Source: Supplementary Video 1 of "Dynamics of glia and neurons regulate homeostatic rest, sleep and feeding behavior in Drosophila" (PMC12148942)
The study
The authors use two-photon calcium imaging over days in head-fixed adult female Drosophila walking on an air-supported ball in virtual reality, and ask how activity of glia and of sleep-related neurons relates to behaviour and time of day.

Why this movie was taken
It is an example long recording (fly 1). Ensheathing glia express the calcium sensor jGCaMP8m (R56F03-GAL4; brighter when calcium rises). Imaging lasts 1 s (60 frames, averaged) about once a minute; snippets from the experiment are shown. Top: clock, running from 0 to about 50 h. Middle left: raw imaging data in false colour; the arc around it is the position of the virtual stripe relative to the fly (blue by day, gray by night). Middle right: side view of the fly, with the automatically classified behaviour written above. Bottom: ball velocity, behaviour classes, and glial signal (ΔF/F) in the ellipsoid body (EB, green) and fan-shaped body (FB, blue); gray areas are night (12 h, display off), and a green bar marks the current time. A robot feeder normally delivers food every 4 h. No scale bar.

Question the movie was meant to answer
How, if at all, does ensheathing glia calcium in the EB and FB vary with the fly's behaviour and with day and night?

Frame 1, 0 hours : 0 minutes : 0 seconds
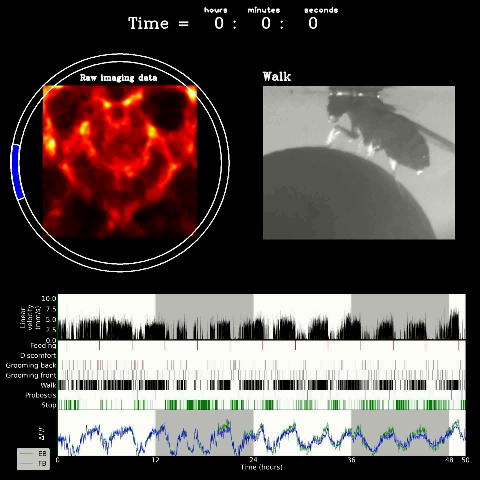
Ensheathing glia wrap the compartments of the fly's central complex, a set of midline neuropils that includes the ellipsoid body (EB), which holds a heading signal, and the fan-shaped body (FB), which contributes to navigation and sleep control. These glia form sheaths at neuropil borders and do not fire action potentials, so their jGCaMP8m signal reports calcium inside the glia, not spiking. In other work, ensheathing glia have been linked to sleep through transport of taurine and other transmitters, so their calcium could plausibly follow time awake, locomotion, feeding or the clock. Minute-by-minute sampling over two days, under a day/night display and scheduled feeding, can help separate these.

At time zero it is day: the fly stands upright on the ball, classified as walking, with the stripe visible. Glial calcium is already measurable, tracing a network of bright borders around darker neuropil interiors; brightness also reflects how densely the processes are packed, so one frame gives no calcium level. The pre-drawn ΔF/F traces start at an intermediate value. Across the whole recording EB and FB glia rise and fall nearly together over hours, by day and night, often rising during sustained walking and falling when stops are frequent, which hints at behavioural state more than light.

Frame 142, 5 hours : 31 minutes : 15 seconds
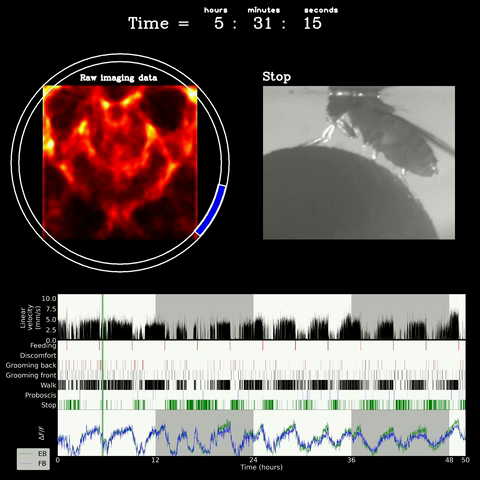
Over these first hours, ensheathing glial calcium behaves as a slow signal. In the first six minutes the fly walks almost continuously, broken only by single snippets of front grooming or stopping, and the stripe swings widely around it. Glial brightness stays within about 4% of its mean, so these glia do not obviously follow moment-to-moment heading.

Over hours, the traces show EB and FB calcium falling together during the stop-rich period after the first feeding to a low near 2 h, then climbing through sustained walking to a high level near 5 h. The second feeding comes just after 5 h. Now, about 25 minutes later, the fly is stopped with its legs splayed on the ball, and the bar sits on a fresh drop in both traces, still in daytime. The glia may be integrating activity or metabolic demand that eases with rest, but the meal itself could also lower calcium; here the two coincide. One "stop" label does not establish sleep, and the raw image shows no clear dimming.

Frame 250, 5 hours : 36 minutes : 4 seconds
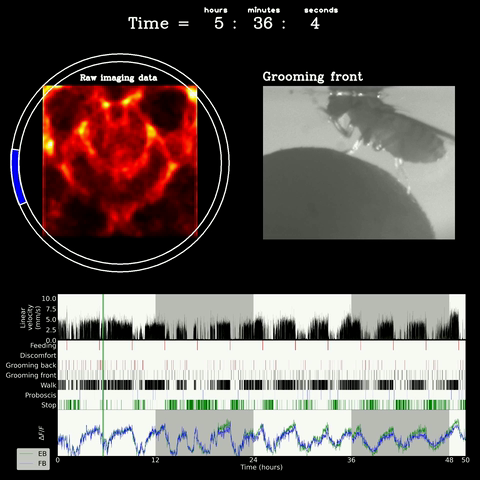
The fly is in a quiet but awake spell: over about five minutes it alternates grooming with stops and walks only twice, briefly, near 5:32:30 and 5:35. It first grooms the back of the body with its hind legs, then stops for about a minute and a half from 5:33:07, with one proboscis label, and from about 5:35:20 turns mainly to front grooming, which continues at 5:36. This interrupted stillness falls short of the roughly five minutes of immobility conventionally used to define fly sleep. The stripe makes its larger moves around the two walks and only creeps during the long stop, so the fly turned the ball mainly when it stepped.

Ensheathing glial calcium stays in its post-feeding decline, with EB and FB traces falling together. The EB-region network has dimmed by about 8% since 5:31 without shifting sideways, although a small focus change could contribute. Grooming brings no clear rebound, which suggests that brief leg movements alone do not drive this signal; sustained walking may matter more. Calcium can evidently begin to fall before consolidated sleep, but recent feeding remains an alternative cause.

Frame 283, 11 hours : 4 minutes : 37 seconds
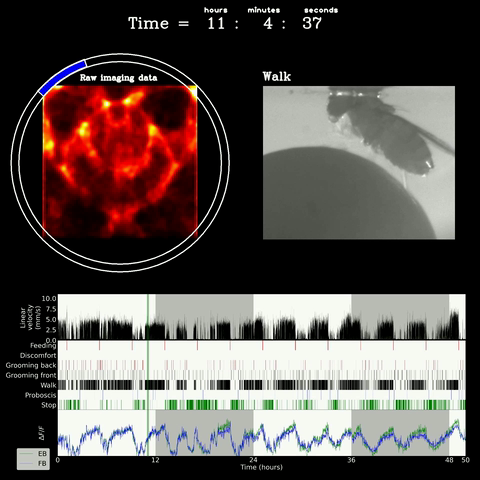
Ensheathing glia go through another full cycle here: calcium rises with sustained walking, collapses when walking breaks up, and recovers as walking resumes. The fly first keeps grooming its front end, with a stop and one brief walk. The traces then show EB and FB calcium bottoming out near 6 h and climbing through the long walking bout to about 9 h, quickly at first and then toward a plateau. Just after the third feeding both fall steeply, staying low through a stop-rich spell until roughly 10.5 h. By 11:04 the fly is walking and calcium is partway back up, still in daytime.

Because the whole cycle occurs by day, light alone cannot explain it. The slow, flattening rise suggests a process that accumulates with activity and approaches a ceiling, perhaps metabolic or transmitter load, and clears faster during rest. The fall again follows a meal, so feeding and rest remain entangled. The raw glial network differs only subtly, partly through tissue shift.

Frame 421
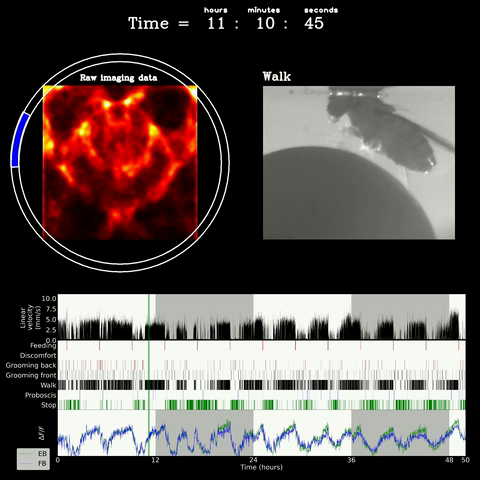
The ensheathing glia stay on the rising limb of their cycle while the fly keeps up a walking bout. EB-region brightness creeps up by roughly 5% over these six minutes, in the direction of the traces but barely above the variation between neighbouring snippets. The fly walks throughout except for about half a minute near 11:05:20, when it stops, grooms its front end and stops again. The glial network looks the same during that break as in the walking snippets on either side, so a brief pause does not visibly reset the signal. This fits a glial process that integrates over tens of minutes and falls only when rest accumulates.

The stripe circles the fly repeatedly, usually in the same sense, with only short spells on one side. The fly is therefore turning again and again rather than holding a heading. No sector of the EB glia brightens in step with the stripe through these turns, which again argues against heading coding. Small differences in fine processes are no larger than the variation between snippets.

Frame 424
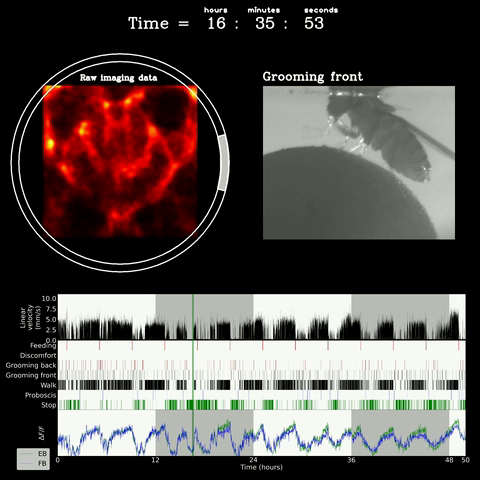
The ensheathing glia are now near the bottom of a calcium cycle during a night-time spell rich in stops. The EB region is about a fifth dimmer than at 11:10, at its borders and at the brightest nodes; tissue shift may add to this, but both traces are also low.

In between, EB and FB calcium kept climbing with walking until the fourth meal near 13 h, apart from a small dip at lights-off, when the fly walked on more slowly. It then collapsed as stops took over. It recovered partly with a walking bout from about 14.6 to 15.8 h and fell again within about 20 to 30 minutes of the fly ceasing to walk. This second fall begins more than two hours after one meal and before the next, so a meal is not needed to trigger it. That strengthens the link with rest, although earlier meals may still promote stopping.

The rise and fall in darkness also show that the visible stripe is not required. The fly is front grooming, so it is awake at this moment; probably the low calcium reflects recent accumulated rest, with brief grooming too weak to restore it.

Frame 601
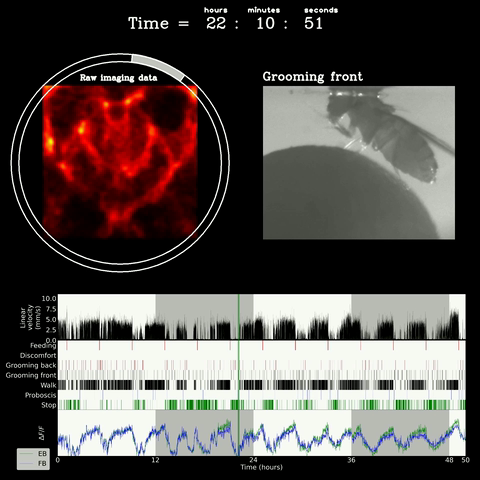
The ensheathing glia are again at the bottom of a cycle, after a second large rise and collapse entirely within the night. Near 16:40 the fly shifts from front grooming through stops to brief walks, and the stripe moves toward its front. The raw network does not visibly change over those minutes, but the traces then show a sharp calcium peak near 17 h with a walking bout of roughly 15 minutes, just before the fifth meal. These glia can therefore refill within about a quarter of an hour. Calcium then falls through a stop-rich spell and climbs to a high level during sustained walking at about 19.5 to 21 h. Recovery starts earlier, near 18.7 h, exactly when intermittent walking returns, so it needs no drive other than walking.

EB calcium now separates slightly above FB, perhaps a regional difference in glial load, though baseline drift could contribute. Both collapse together after the sixth meal as stops return, again leaving feeding and rest entangled. By 22:10 the fly is front grooming, awake, while its glia remain dim, supporting the idea that grooming does not restore the signal.

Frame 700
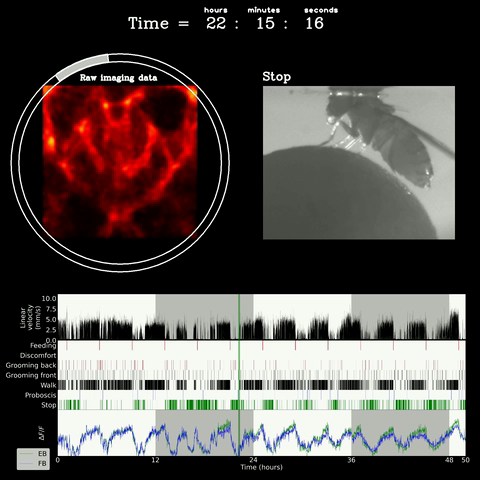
The ensheathing glia hold at the floor of their cycle while the fly settles from grooming into rest. The fly is still front grooming until about 22:11:50, then is classified as stopped in every snippet from 22:11:55 on, with its forelegs back on the ball and its body almost motionless. The glial network keeps the same brightness, within about 2%, through this switch, and both traces sit at their trough. Ending grooming therefore produces no further visible drop, as expected if calcium had already reached its resting level during the earlier stops and whatever drives it had largely cleared; a change too small for single raw snippets could be missed.

The three and a half minutes of stopping seen here could belong to a sleep bout but do not establish one. The virtual stripe, not displayed at night, crosses the fly's front as grooming ends and then only jitters, so the fly turned the ball little afterward. No part of the EB glia follows that crossing, again arguing against heading coding.

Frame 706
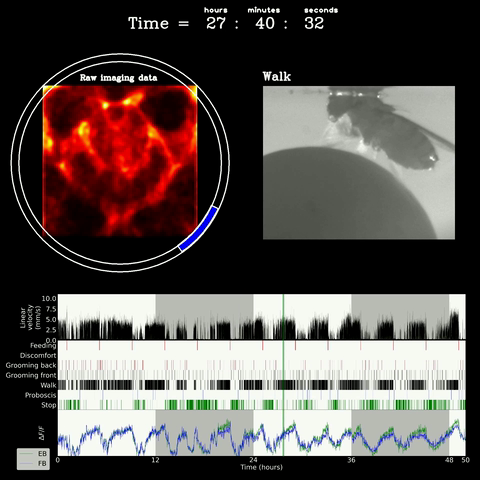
The ensheathing glia have refilled with calcium, emptied and begun refilling again, and are now on the rising limb of a new cycle as the fly walks in the second day. The traces show EB and FB calcium leaving the 22 h trough as walking resumes, still in darkness, reaching an intermediate level before the display returns at 24 h. They then peak near 25 h, so light may add to the drive but cannot have started the rise.

After the seventh meal, at about 25 h, stops take over and both regions fall together to a low near 26 h. This again leaves feeding and rest coupled. Walking then resumes and calcium climbs for over an hour. At 27:40 the glial network is clearly brighter than at 22:15, at its junctions and within the EB region, though altered border shapes suggest some tissue shift. The similar daytime and night-time cycles favour slow integration of active wakefulness, probably through accumulated metabolic demand, over a simple daily rhythm.

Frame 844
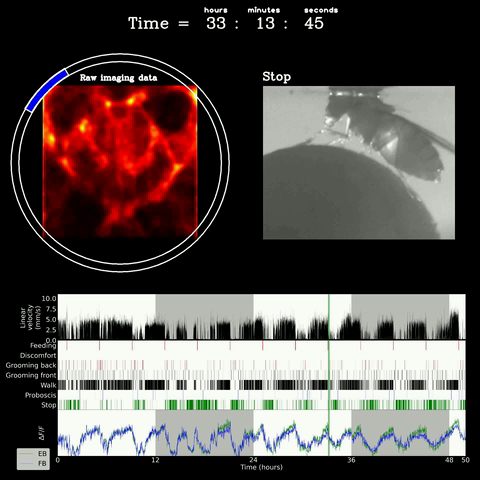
The ensheathing glia have gone through another complete daytime cycle and are now near the crest of the next, as the fly stops minutes after a meal. From 27:40 to 27:46 the stripe circles widely while the fly walks, with breaks for grooming and one brief stop, yet glial brightness stays within about 4%, again inconsistent with heading coding. The traces then show EB and FB calcium climbing to a peak near 29 h, falling together after the eighth meal to a low near 30.5 h as walking becomes patchy, and rising again, with a small dip near 32 h despite continued walking, until about 33 h.

By 33:13, roughly five minutes after the ninth meal, the fly's abdomen is visibly fuller, with a pale area exposed along its side, so it probably took a large meal. The fly has stopped while both traces are still high or only starting down. One stopped snippet cannot show that calcium lags behaviour, although slow clearance would look like this. Satiety could be promoting rest, or lowering calcium directly. The raw network is slightly dimmer than at 27:45, but tissue shift could explain this.

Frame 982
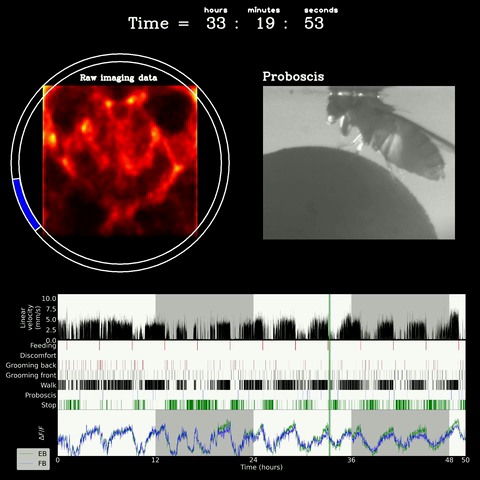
The fly winds down after its meal but is not yet settled into rest. Until about 33:17:40 it alternates stops and short walks with bouts of back grooming. During a stop at 33:16:17 its proboscis is clearly extended forward from the head, and over the next few snippets it is withdrawn before the fly steps again. It then stops and front grooms steadily; the proboscis label at 33:19:53 interrupts that grooming without a visible extension. The stripe swings around the fly during the walk-stop phase, then drifts only a little, so turning has largely subsided. The abdomen remains distended. In other work, rhythmic proboscis extensions mark deep sleep but also occur in waking flies [PMC12188248]; this one sits within seconds of walking, so post-meal mouthpart activity is more likely.

Ensheathing glia lie just past the crest of their cycle. The network keeps its pattern through every behavioural switch, with perhaps 3 to 4% dimming by the end, near the variation between snippets. The traces fall more clearly only over the following hour, consistent with slow clearance during accumulating rest. Recent feeding could cause the same decline.

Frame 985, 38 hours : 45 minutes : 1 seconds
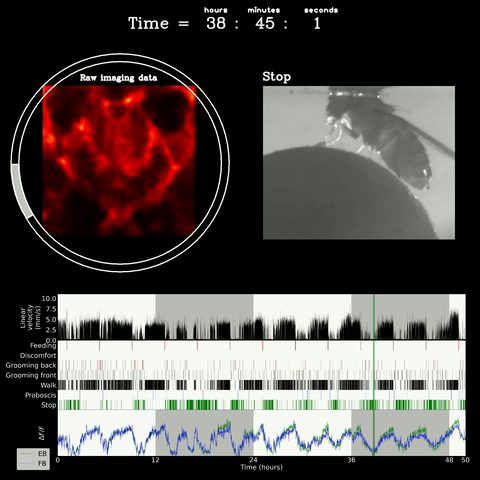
The ensheathing glia have emptied to the bottom of another cycle, now in the second night, while the fly is stopped with its legs on the ball and its abdomen lowered toward the surface. The glial network is dimmer at most junctions and around the EB, with its geometry largely preserved, so tissue shift is an unlikely main cause.

The traces show only a shallow trough near 34 h, after a short stop-rich spell, then a climb with walking. At lights-off, 36 h, both regions dip by about a quarter and recover by 37 h while the fly walks on more slowly, so light may act on calcium through walking speed. After the tenth meal, near 37 h, a denser run of stops brings a deeper fall over about an hour and a half. More rest goes with a deeper fall in this pair, but after the third meal a short spell of stops emptied the glia fully, so rest is not the only determinant. The lowered posture may reflect sleep, but one snippet cannot show it.

EB calcium appears to swing further than FB, above it at peaks and slightly below here, so baseline drift alone is a poorer explanation for their earlier separation.

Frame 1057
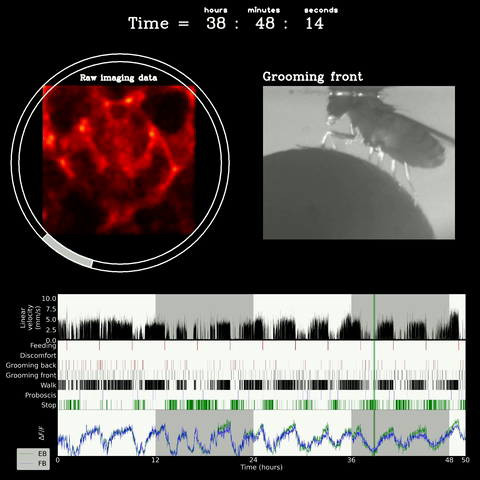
The fly rouses from a rest posture while its ensheathing glia stay at the floor of their calcium cycle. Through about 38:46:45 it is stopped, with its body slung low and abdomen resting near the ball, apart from one brief body shift near 38:46:13. By 38:47 it has raised its forelegs to front groom, and by 38:48:14 the abdomen is lifted and the legs extended. That quick reversal makes the lowered posture more likely a relaxed, perhaps sleep-like state than just post-meal distension, though under two minutes of interrupted stopping cannot establish sleep.

The glial network keeps the same brightness and pattern through the switch, within about 2%, so waking to groom does not immediately refill these cells. The traces climb only later, as walking returns, consistent with a slowly accumulating drive.

The virtual stripe creeps steadily one way during the stop, by about 50 degrees in two minutes, then nearly holds still during grooming. The ball probably drifted under a passive or sagging fly, so stripe movement alone is not proof of active turning.

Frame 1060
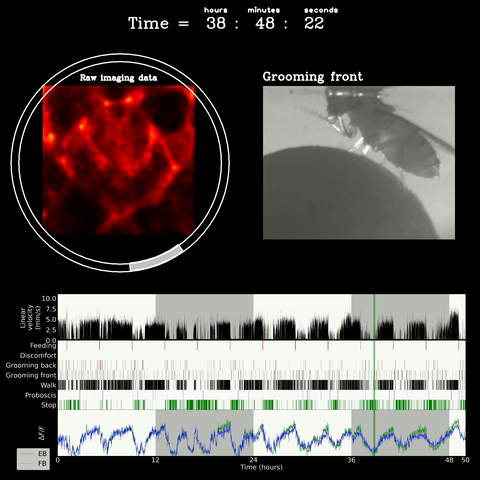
The fly carries on front grooming, and its ensheathing glia stay at the floor of their calcium cycle. Over these eight seconds the forelegs leave the ball and sweep around the head, while the abdomen sinks back toward the ball. The EB region and junctions keep the same brightness, and the fine borders differ no more than between any two successive images. Eight seconds is also far too short to test a signal that refills over a quarter of an hour or more.

The virtual stripe jumps by roughly 50 degrees, so the fly probably pushed the ball with its supporting legs while grooming. The stripe's near-stillness during grooming in my last note was therefore not general. No sector of EB glia follows the jump.

The abdomen now drops in an awake, grooming fly, so a lowered abdomen alone is weaker evidence for a sleep-like state than I suggested.

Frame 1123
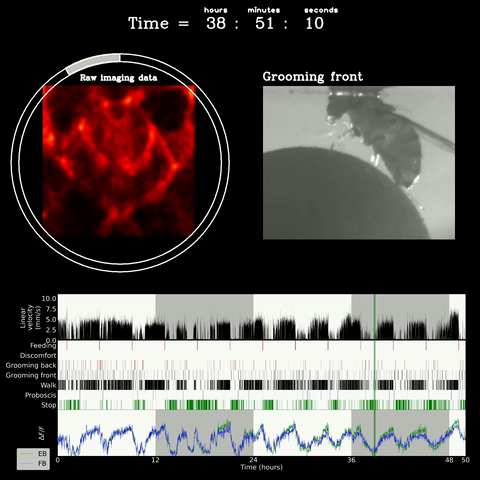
The fly is awake and restless, and its ensheathing glia stay at the floor of their calcium cycle. It front grooms with one pause, grooms its back at 38:50:05, stops for about 40 seconds, walks briefly at 38:51:02 and then grooms again. In the stop near 38:49:18 the forelegs are still held off the ball, so that label marks a pause within grooming rather than rest. By 38:51:10 its abdomen is flexed sharply downward, possibly a postural adjustment or an effort to defecate or lay an egg, though neither is visible.

Calcium in the EB region and at the main junctions does not visibly change through these switches, so several minutes of interrupted grooming do not noticeably refill the glia, and one snippet of walking is too short to do so. The lower borders wander slightly between images and return to a shape like that at 38:45, so this is a small reversible focus change rather than glial remodelling or calcium redistribution.

The virtual stripe swings from behind the fly to its front. About half of that swing falls within back grooming and the long stop, and the other half comes with the brief walk. No EB sector follows it.

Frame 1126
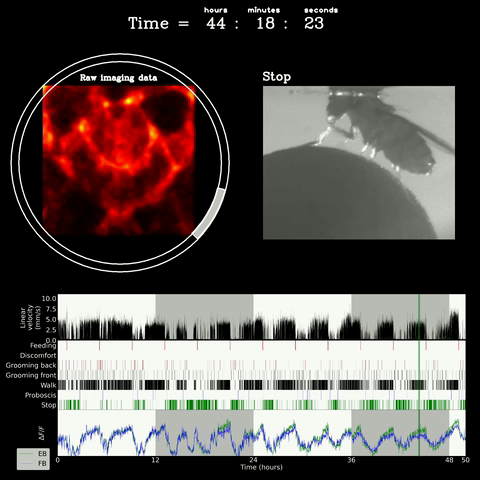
The ensheathing glia have refilled with calcium, partly emptied and refilled again, and now sit near a crest late in the second night, with no display. The network is over a quarter brighter in the EB region than at 38:51, most strongly at junctions that have kept their positions, so calcium explains this better than tissue shift. The lower EB border has also become a continuous arc, which may be partly a focus change.

The traces show calcium climbing with walking to about 41 h, then a shallower trough near 42.5 h after the eleventh meal, even though stops from about 41.5 to 43 h are at least as dense as around 38 to 39 h. Depth is therefore not set by accumulated rest alone; a narrowing ΔF/F range, for example from bleaching or baseline choice, could contribute. EB again exceeds FB at the crest, supporting its larger swing.

The fly is labelled stopped, yet its glia remain bright, as expected if they reflect walking over the preceding tens of minutes; one snippet, though, could be a pause within a walking bout. Crests repeatedly precede meals, so growing hunger could drive both walking and calcium.

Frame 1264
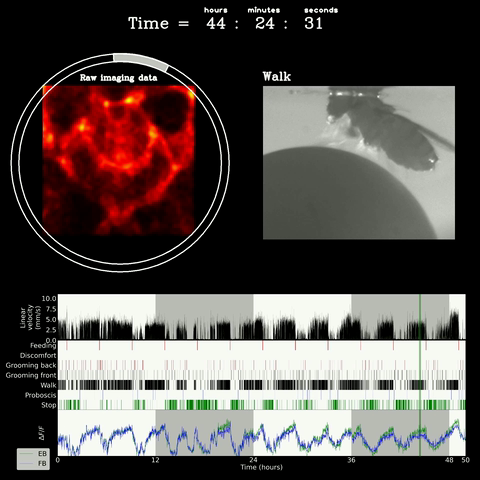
The ensheathing glia hold at the crest of their calcium cycle while the fly walks on and off in the dark. After the stop at 44:18 it walks for most of the six minutes, its legs blurred by stepping, but breaks off for single stops near 44:19:27, 44:22, 44:23 and 44:24:15 and for one spell of front grooming near 44:22:50. At 44:24:23, standing on the ball, it extends its proboscis, and by 44:24:31 it is walking again; the extension belongs to this waking bout. Neither the EB region nor the main junctions brighten or dim consistently with these switches, and both traces are on a plateau. Walking here seems to maintain a level already near its ceiling, with input and clearance probably roughly balanced, rather than adding to it.

The stop at 44:18 gives way to stepping within seconds, so it was only a pause and is weak evidence for integration. During walking the virtual stripe swings all the way around the fly, with no display to steer by, and no EB sector follows. Walking this late before the next meal, near 45 h, also fits a hunger drive.

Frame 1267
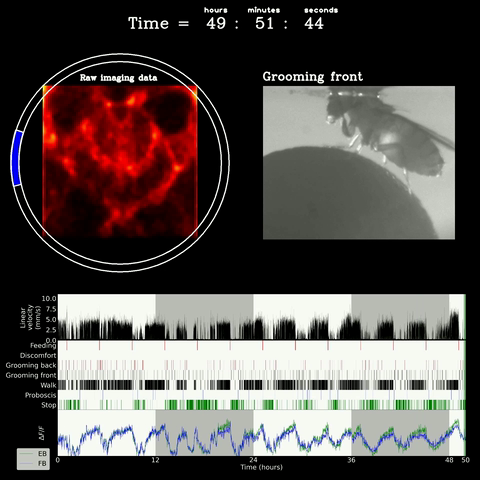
The ensheathing glia have emptied, refilled and begun emptying again, and are now on the falling limb after a crest early in the third day. The EB and most junctions are dimmer than at 44:24 while the network largely keeps its layout, so falling calcium is a better explanation than tissue shift.

The traces show both regions falling together after the twelfth meal, near 45 h, as stops dominate, to a low from about 46 to 46.5 h. They recover from about 46.6 h, just as intermittent walking returns, filling roughly 40% of the time while stops remain frequent. Partial walking is thus enough to start a slow refill, and no other drive is needed, although growing hunger could contribute. Faster walking after lights-on at 48 h carries calcium to one of its highest crests, with EB again above FB. Both then drop steeply after the thirteenth meal, near 49 h.

The fly is front grooming in daylight with a pale, distended abdomen, so neither light nor brief wakefulness holds calcium up. Over two days, the cycles favour slow integration of waking activity over a simple day-night rhythm, but the four-hourly meals leave hunger and satiety entangled with it.

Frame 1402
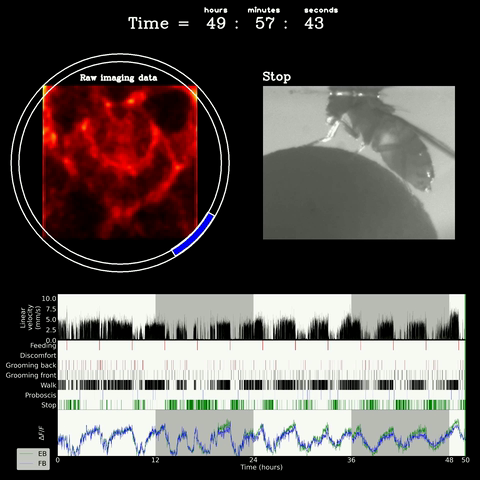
The fly settles from grooming into its longest stopped spell shown so far, in full daylight and within an hour of a meal, while its ensheathing glia remain on the falling limb of their calcium cycle. From 49:52:24 it is labelled stopped in every snippet, forelegs on the ball and abdomen still distended, and the abdomen sinks toward the surface within the first minute and then stays there. The labels span about five and a half minutes, but near 49:54:16 the body and hind legs shift and the virtual stripe jumps by about 45 degrees. Uninterrupted stillness therefore lasts about three and a half minutes by the end. That falls short of the conventional five-minute sleep criterion, so sleep is plausible but not established.

The glial network keeps its layout, with at most 2 to 3% dimming in the EB region, close to the variation between snippets. Calcium had already dropped steeply before this stillness, so sleep onset does not switch it off abruptly. Slow clearance during rest fits, but satiety could still cause both the resting and the decline.

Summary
Ensheathing glia wrap the EB and FB, and their jGCaMP8m signal reports calcium inside the glia rather than neuronal spiking. In this fly the two regions cycled together over hours. Calcium climbed during sustained walking, often flattening toward a plateau (near 9 and 44 h), and fell through stop-rich spells, reaching lows near 6, 16.5, 22, 26, 38.6 and 46 h. Crests near 5, 9, 13, 21, 25, 29, 33, 37, 41, 45 and 49 h mostly ended around a meal, after which the fly walked less. A smaller cycle near 15–16.5 h fell without a fresh meal, within about half an hour of the fly ceasing to walk. Switches among walking, stopping and grooming over minutes, and wide swings of the stripe, produced no consistent change in the glial network. These cells probably integrate a slow, activity-related load, metabolic or transmitter, over roughly half an hour, and it clears during rest. The movie ends at 49:57 with the fly labelled stopped for about five minutes, though a brief movement interrupts this rest, as calcium declines.

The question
The movie answers this partly. It shows clearly that EB and FB glial calcium follows behaviour over tens of minutes to hours: high after sustained walking, low after accumulated stops. Full cycles occur by day (5–11 h) and night (16–22 h), so neither the light display nor a simple day-night rhythm sets the level. Light has a modest effect: at lights-off near 12 and 36 h the fly walks on more slowly and calcium dips for about half an hour, probably through walking speed. The depth of a trough is not set by rest alone, since the one near 42.5 h is shallow despite dense stops. The traces carry most of this evidence. The raw frames at 16:35 and 38:51 support it, dimmer than those at 0:00 and 33:13, though tissue shift contributes to some differences. This movie cannot separate walking from hunger, or rest from satiety, nor show that stops are sleep. It is one fly, without causal tests.

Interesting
1. Glial calcium and walking fall into roughly four-hour cycles matched to the feeder, with crests just before meals. Hunger drives walking in other work [PMC5042652], and meals can induce 20–40 minutes of sleep [PMC5119887]. The study's other flies help: when fly 2 went about 16 hours between meals, its four-hour cycles disappeared and its glia held an intermediate plateau during long walking until the next meal, while fly 3 showed calcium peaks with short walks between meals. This suggests that meals pace the cycles largely by changing walking and rest, and that calcium does not simply track hunger. A direct effect of feeding remains possible. Omitting meals, or giving food without calories, while holding walking constant would test it.

2. EB calcium swings further than FB calcium from about 20 h, higher at most crests and slightly lower at several later troughs. EB glia might carry more load. EB also swings further than FB in fly 2 and at crests in fly 3, so drift in this fly alone is an unlikely cause, but expression, focus or normalization could still produce it. A calcium-insensitive reference fluorophore and volumetric imaging would test this.

3. Refilling can be quick: near 16.8 h a walking bout of roughly 15 minutes takes calcium from its floor to a sharp peak. Recoveries near 18.7 and 46.6 h begin just as intermittent walking returns, so nothing here requires loading without locomotion. Wakefulness and locomotion still coincide, and grooming alone was only seen in short spells. Stopping the ball, or gently keeping a fed fly awake without walking, would separate them.

